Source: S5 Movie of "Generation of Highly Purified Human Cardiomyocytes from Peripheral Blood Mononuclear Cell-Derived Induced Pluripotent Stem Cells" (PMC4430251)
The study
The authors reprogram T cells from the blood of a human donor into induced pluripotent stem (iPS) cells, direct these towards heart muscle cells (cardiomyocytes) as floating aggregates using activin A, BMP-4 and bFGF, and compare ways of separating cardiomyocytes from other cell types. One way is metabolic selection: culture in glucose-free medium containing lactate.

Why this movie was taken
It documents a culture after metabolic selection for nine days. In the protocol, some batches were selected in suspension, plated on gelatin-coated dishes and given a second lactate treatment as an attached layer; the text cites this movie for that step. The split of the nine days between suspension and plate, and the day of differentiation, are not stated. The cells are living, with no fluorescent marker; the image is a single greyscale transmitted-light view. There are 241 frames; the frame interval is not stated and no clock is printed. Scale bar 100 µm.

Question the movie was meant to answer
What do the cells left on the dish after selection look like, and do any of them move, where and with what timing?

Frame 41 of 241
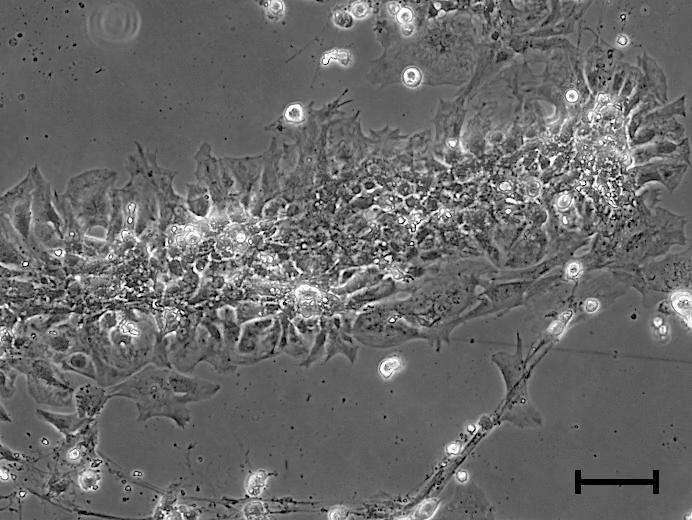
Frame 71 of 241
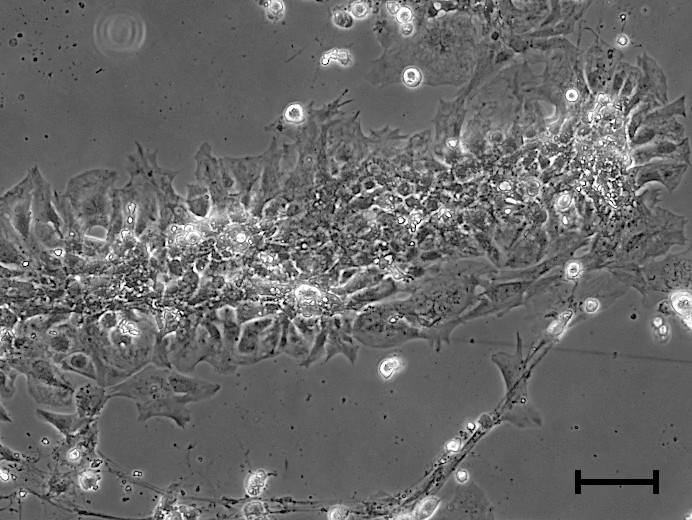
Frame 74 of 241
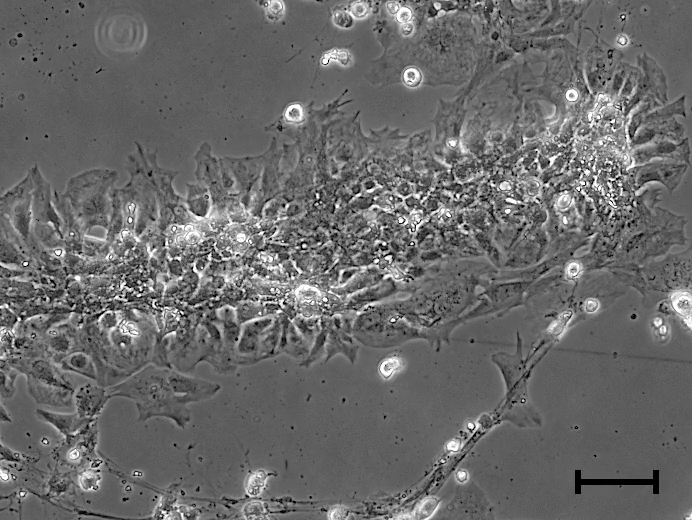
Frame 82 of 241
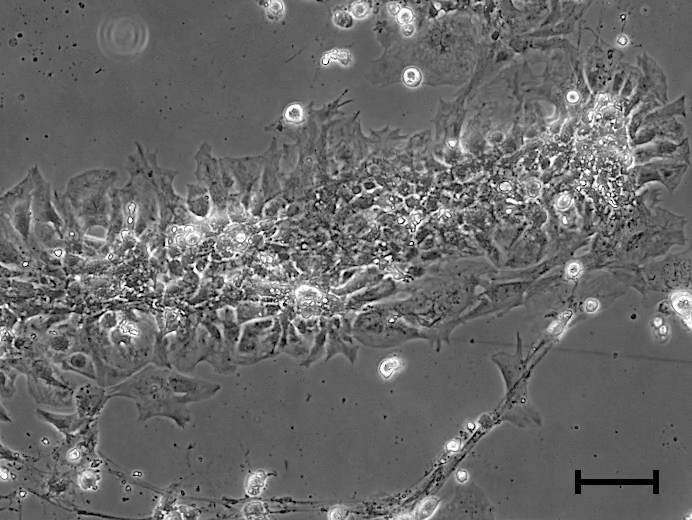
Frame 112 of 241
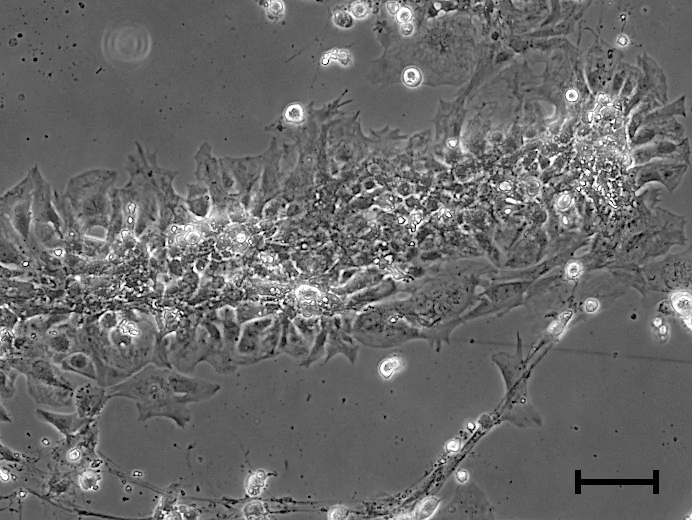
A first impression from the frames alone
Two muscle tissues joined by a visible cord beat on separate clocks. Seen in frames (tracked in the notes): the band contracts at 33, 75, 118, 160 and 204, and the strand at 38, 91, 148 and 204. Their intervals differ (42-44 against 53-57 frames) and the lag slips from 5 to 16, 30 and about 1 frame. Established knowledge: well-coupled cardiomyocytes follow the faster pacemaker, so the slower strand should have been captured. Inference: the upper cord and star-shaped cell carry some passive force but too little current to excite the muscle beyond them. Loss of conducting cells during selection, a non-cardiac bridge, or current lost at the junction of a thin cord with a large tissue could each explain this.

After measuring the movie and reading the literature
Two joined heart-muscle tissues keep different beats
In one film of purified human heart muscle cells, a wide band and a thin strand that look joined beat at different rates (5 and 4 beats seen), and at one end both tug on the same spot, but the film is too short to show that they never influence each other.

What cannot be tested comes first. There is no voltage, calcium or cell-type signal, no view below the frame and only one full slip between the rhythms. So the cause of the two clocks, and whether they influence each other, stay open.

What is seen is firm for one field. The band contracts five times, every 42-44 frames, and the strand four times, every 53-57 frames; the lag runs 4.4, 15.9, 30.3, 0.9 frames. Drift and spliced frames are excluded. A block test finds 1039 of 1121 strongly moving blocks on the band's clock and one organised exception, the strand's 52 blocks. The strand ignores three of three band beats that fall well inside its interval. Coincidence at 204 is what slipping would give, but a 4:3 rhythm is not excluded.

The first reader's anatomy needs three corrections. First, the upper-right cord is not measured to carry the band's pull: cord cells move no more than 0.015 px at four of four band beats, and about 100 um is nearly still, apart from small lasting shifts of 0.04-0.06 px at one or two of four strand beats. Second, force does meet at the lower-left end, where fine fibres run to a clump on the band's clock: one patch goes left at four of four band beats and right at two of two strand-only beats. Third, the upper strand lengthens as it moves downward. The muscle that drives it may be lower in the strand or out of view, so 'strand muscle' is an inference.

The other attached-layer movies give a contrast. Before the second lactate round, 6 and 7 tracked islands in S3 and S4 beat on one clock, and a matched test with injected controls finds no second beating group (S3 0 of 1093 blocks; S4 10 of 910, irregular and not beats). Fig 3B shows cTnT-negative nuclei between islands at that stage. Loss of such cells could uncouple islands, but this rests on two fields before and one after, not the same ones.

The best reading is two pacemaking sources with too little electrical coupling, about 70%. The paper mentions beating islands, and in the passages and figures checked does not describe separate rhythms. Several rhythms in one dish are known from PMC13405318, and synchrony that comes and goes across fibroblast bridges from PMC3123623. What remains new is small: this join, this shared tug and the contrast with S3 and S4.

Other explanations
1. Weak coupling giving a 4:3 rhythm or intermittent capture (about 20%). For: strand advances 1.27, 1.35, 1.30 band cycles per beat (4:3 = 1.33); the 3.5-frame departure is comparable with jitter. Against: the lag is 0.9, not 4.4, after one round. Not refuted. 
2. Partial block with the strand following every nth band beat (under 5%). Against: lags range from 0.9 to 30 frames; ratio not an integer. 
3. Artefact (under 1%). Against: checks. 
Compatible with the best explanation, about where the second source sits: muscle mainly below the frame that pulls the visible strand (about 40%). For: downward motion, stretch of the upper part. Against: local shortening between (435,472) and (415,492). 
Also compatible: no cell continuity at the joins, only contact or matrix fibres (cannot tell).

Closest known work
Nearest opened: PMC13405318: label-free video of cardiomyocyte clusters, 16 recordings, where fields hold several locally synchronous groups. Same: more than one rhythm in a dish. Left as new: a join that can be followed, a shared patch pulled by both rhythms, and single-clock fields from the same study before the second selection. 
PMC3123623 (opened): two cardiomyocytes or networks joined through fibroblasts synchronise, more slowly with more fibroblasts, and at times lose synchrony. Same: weak bridge by non-muscle cells. Differs: designed bridge, identified cells, long recordings. 
Abstracts only: PMC517946 separately beating myocytes through narrow channels; PMC8178324 and PMC5684290 the faster rhythm does not always win, against the first reader's premise; PMC5797104 mechanical entrainment depends on amplitude and frequency.

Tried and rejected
Single-threshold island segmentation of S5 merged tissues. First event-triggered pull measure was contaminated by strand beats, replaced by local baselines. First off-clock block test was useless: compression noise in S5 gave 403 blocks and left few free frames in S3; replaced by the correlation test with injected controls. The earlier claim of pulls converging on the middle of the strand is withdrawn. Phase resetting cannot be judged from 3 intervals. No conversion to Hz: frame interval unknown. Floating debris and background flickers near 102, 198, 235 are not cell motion.

